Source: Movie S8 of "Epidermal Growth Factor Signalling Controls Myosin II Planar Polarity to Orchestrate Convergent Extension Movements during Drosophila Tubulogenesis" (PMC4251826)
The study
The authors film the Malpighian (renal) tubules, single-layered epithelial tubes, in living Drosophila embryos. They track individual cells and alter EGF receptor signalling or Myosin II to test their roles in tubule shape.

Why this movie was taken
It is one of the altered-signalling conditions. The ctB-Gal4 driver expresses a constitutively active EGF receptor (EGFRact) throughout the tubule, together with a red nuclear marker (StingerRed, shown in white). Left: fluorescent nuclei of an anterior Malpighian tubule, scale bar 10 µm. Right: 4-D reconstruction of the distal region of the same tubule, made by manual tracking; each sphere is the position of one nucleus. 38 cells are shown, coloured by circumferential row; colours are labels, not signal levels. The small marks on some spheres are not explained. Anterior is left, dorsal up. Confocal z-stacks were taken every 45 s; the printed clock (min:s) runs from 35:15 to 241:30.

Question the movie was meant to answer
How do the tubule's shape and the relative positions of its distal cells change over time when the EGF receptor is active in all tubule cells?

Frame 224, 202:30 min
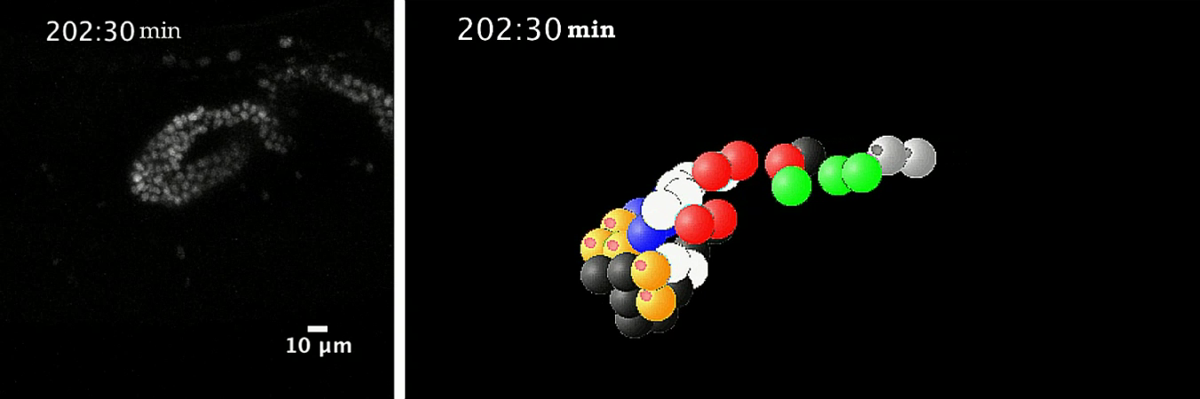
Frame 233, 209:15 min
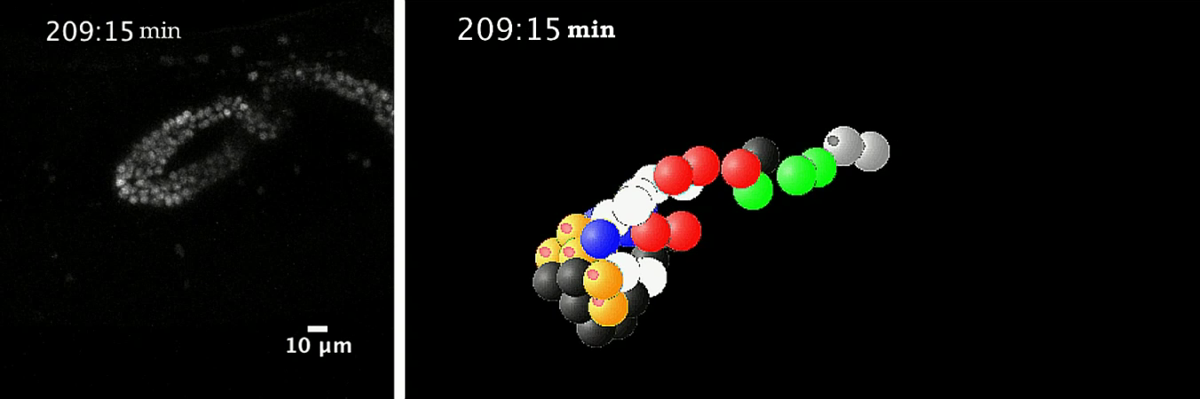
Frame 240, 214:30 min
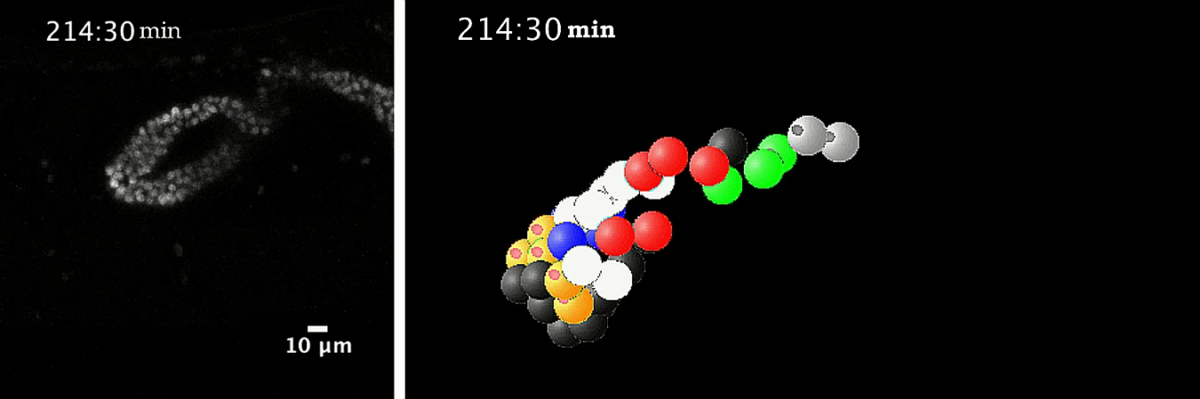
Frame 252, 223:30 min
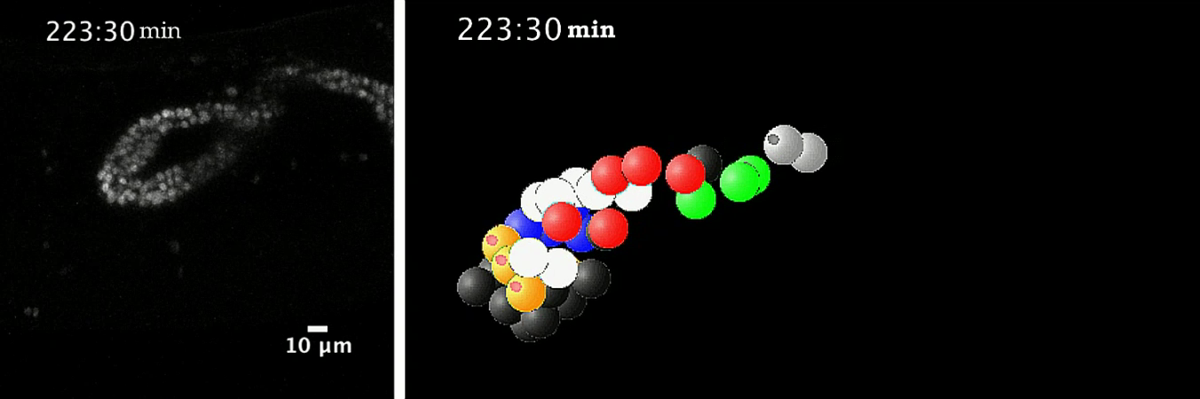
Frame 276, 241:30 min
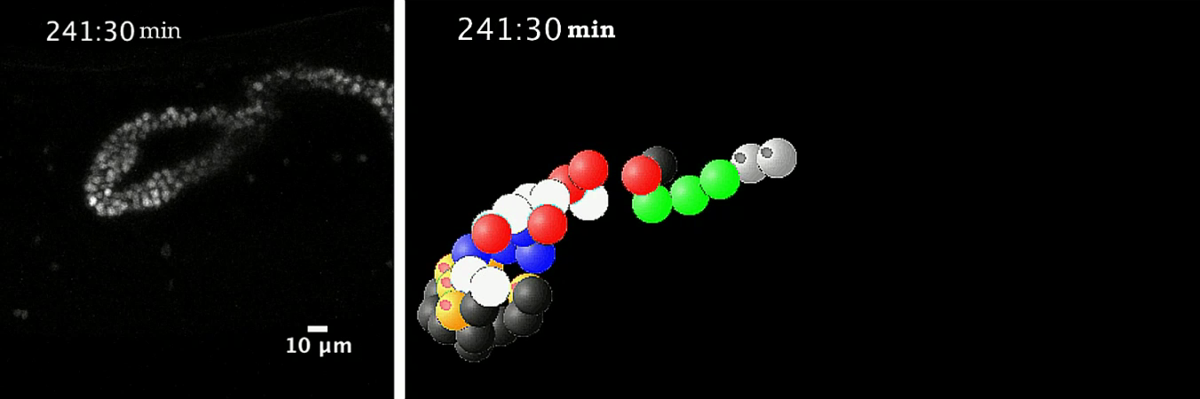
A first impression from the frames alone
One circumferential row is sheared apart along the tube late in the movie, with its near-face cells sliding past the next rows toward the bend. Seen in frames: at about 141-209 min the two inner cells of this row trail the dorsal cells by a roughly constant distance. From about 214 min the offset grows and by 241 min has about doubled. The inner pair then overlies the two next rows, while another member sits out in the arm. Near-face cells of the adjoining row slide toward the leading bend in the same interval. Inference: this is coordinated slip of one face against the other, which gives lasting row mixing without orderly narrowing. It could be shear or torsion of the epithelium, or cells moving in opposite axial directions because they lack a shared polarity. It occurs as forward movement slows, so it is not simply part of fast transport. The notes record the local overlap but not the progressive, one-sided shear.

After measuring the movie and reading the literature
Late row "shear" runs mostly around the tube
In one fly kidney tubule with EGF signalling switched on everywhere, a ring of cells seems to be pulled apart along the tube late on, but when positions are measured along the bent tube most of the change on the visible face is sideways, around the tube, with a smaller lengthwise part; why it happens is untested.

The red row lies where the thin distal arm of a bent renal tubule widens into the limb behind the leading bend. The first reader saw its two near-face cells slide toward the bend and read this as one face slipping past the other along the tube.

On screen the description is largely right. Between 210 and 241 min the horizontal offset between near-face cell N1 and dorsal cell A1 grows from 9.2 to 17.2 um, while forward speed falls by nearly half. The tracked spheres sit on the nuclei under one fixed scaling, so the drawing was not turned.

But a horizontal offset is not a distance along a slanting tube. The N1-A1 distance in the image rises only by a third and N2-A1 not at all. Against a midline drawn from the nuclear image, over 90 variants, 6 of 6 near-face cells move 4-7 um across the tube, while 4 of 4 dorsal cells stay within 1 um. In 6 of 7 near-dorsal pairs the sideways change exceeds the lengthwise one; the pair W1-Dc goes against. A straight axis tilted to 150 deg would also make the lengthwise part larger for the two white pairs. The lengthwise part is smaller but real for 4 of 6 near cells against A1. N1 already lay 17 um bendward of A1 at the start.

I first read this as the limb rolling about its axis. That needs deep cells to move the opposite way. They do not do so clearly: over the full interval one of two does slightly, and over the last 15 minutes none of four does. Lengthwise, the two deep cells also disagree: K3 outruns the near face, which speaks against slip, while D3 falls behind, which fits it. Fits with rotation, shear and scrambled displacements are about equally good, and occlusion order is undecided. So what is seen is a mainly sideways shift of the near face in projection. Rolling, torsion or one-sided sliding as its cause is untested without depth or membranes.

The paper prints the first and last frames in Fig. 3F, F' and reports reduced intercalation with near-normal rates most distally. Fig. S1 shows normal apicobasal polarity and no cell death in such tubules. The sideways shift was not found in what I read. Chiral sliding that twists the fly hindgut is the nearest known case. No second EGFRact reconstruction exists, and in the EGFRDN movie rows also travel around the kink (by eye). Interest is low.

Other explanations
(1) Axial slip of the near face, as the reader proposed, as the main motion: about 15%. For: 6 of 6 near cells gain on A1 axially, 4 of 6 ranges above zero, and deep cell D3 falls behind. Against: the across part is larger in 6 of 7 pairs; deep cell K3 outruns N1 by 5.0 um (3.6 to 6.2), the wrong sense for near-face slip. The deep cells thus split 1 for, 1 against.

(2) Residual convergent extension: about 20% as the main cause, and likely for the axial part. For: R-A1 widens 7.0 to 9.4 um in x; the paper reports near-normal distal intercalation. Against: it does not by itself predict one-sided motion across the tube.

(3) Local circumferential migration or torsion with neighbour exchange on the near face: about 20%. For: near cells shift while deep cells hardly do. Untested without membranes.

(4) Tracking or rendering error, or a drifting midline: about 5%. A midline error of 2-3 um could hide or mimic deep counter-motion, but not the 4-7 um difference between near and dorsal cells. The transform fits nuclei over frames 228-276.

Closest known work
PMC4251826 (opened, source): same movie; reduced intercalation reported, not the row tilt or sideways shift.
PMC5997448 (opened by keyword), nearest: the embryonic fly hindgut twists by chiral cell sliding without junctional remodelling. Same: cells of an epithelial tube shift coherently around its axis. Different: hindgut, wild type and inversion mutants. Left as new: a sideways shift of the near face behind the kink in one EGFRact renal tubule, handedness, contacts and cause unknown.
PMC3898071 (opened by keyword): kink leads and tip-cell anchorage keeps the loop; without tip cells the kink loosens and shifts distally. The passages found report no circumferential shift.
PMC11486408 (search abstract only, not opened): hindgut rotation by sliding, elongation by convergent extension.

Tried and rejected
Rigid 3-D factorisation of 14 tracks as proof of rotation: residual in the last frame fell from 16.6 to 3.3 px, but permuted displacements fit almost as well. Occlusion order as depth test: undecided. Deep-cell counter-motion as a test of rigid rolling: not supported, so the earlier claim that the limb simply rolls was narrowed. K3 as sole evidence against face slip: withdrawn, since D3 goes the other way. First midline was unreliable at frames 228-236 and clamped R. Tracking dorsal red before about frame 200: identities merged. Row spread in S6 and S2: not measured.

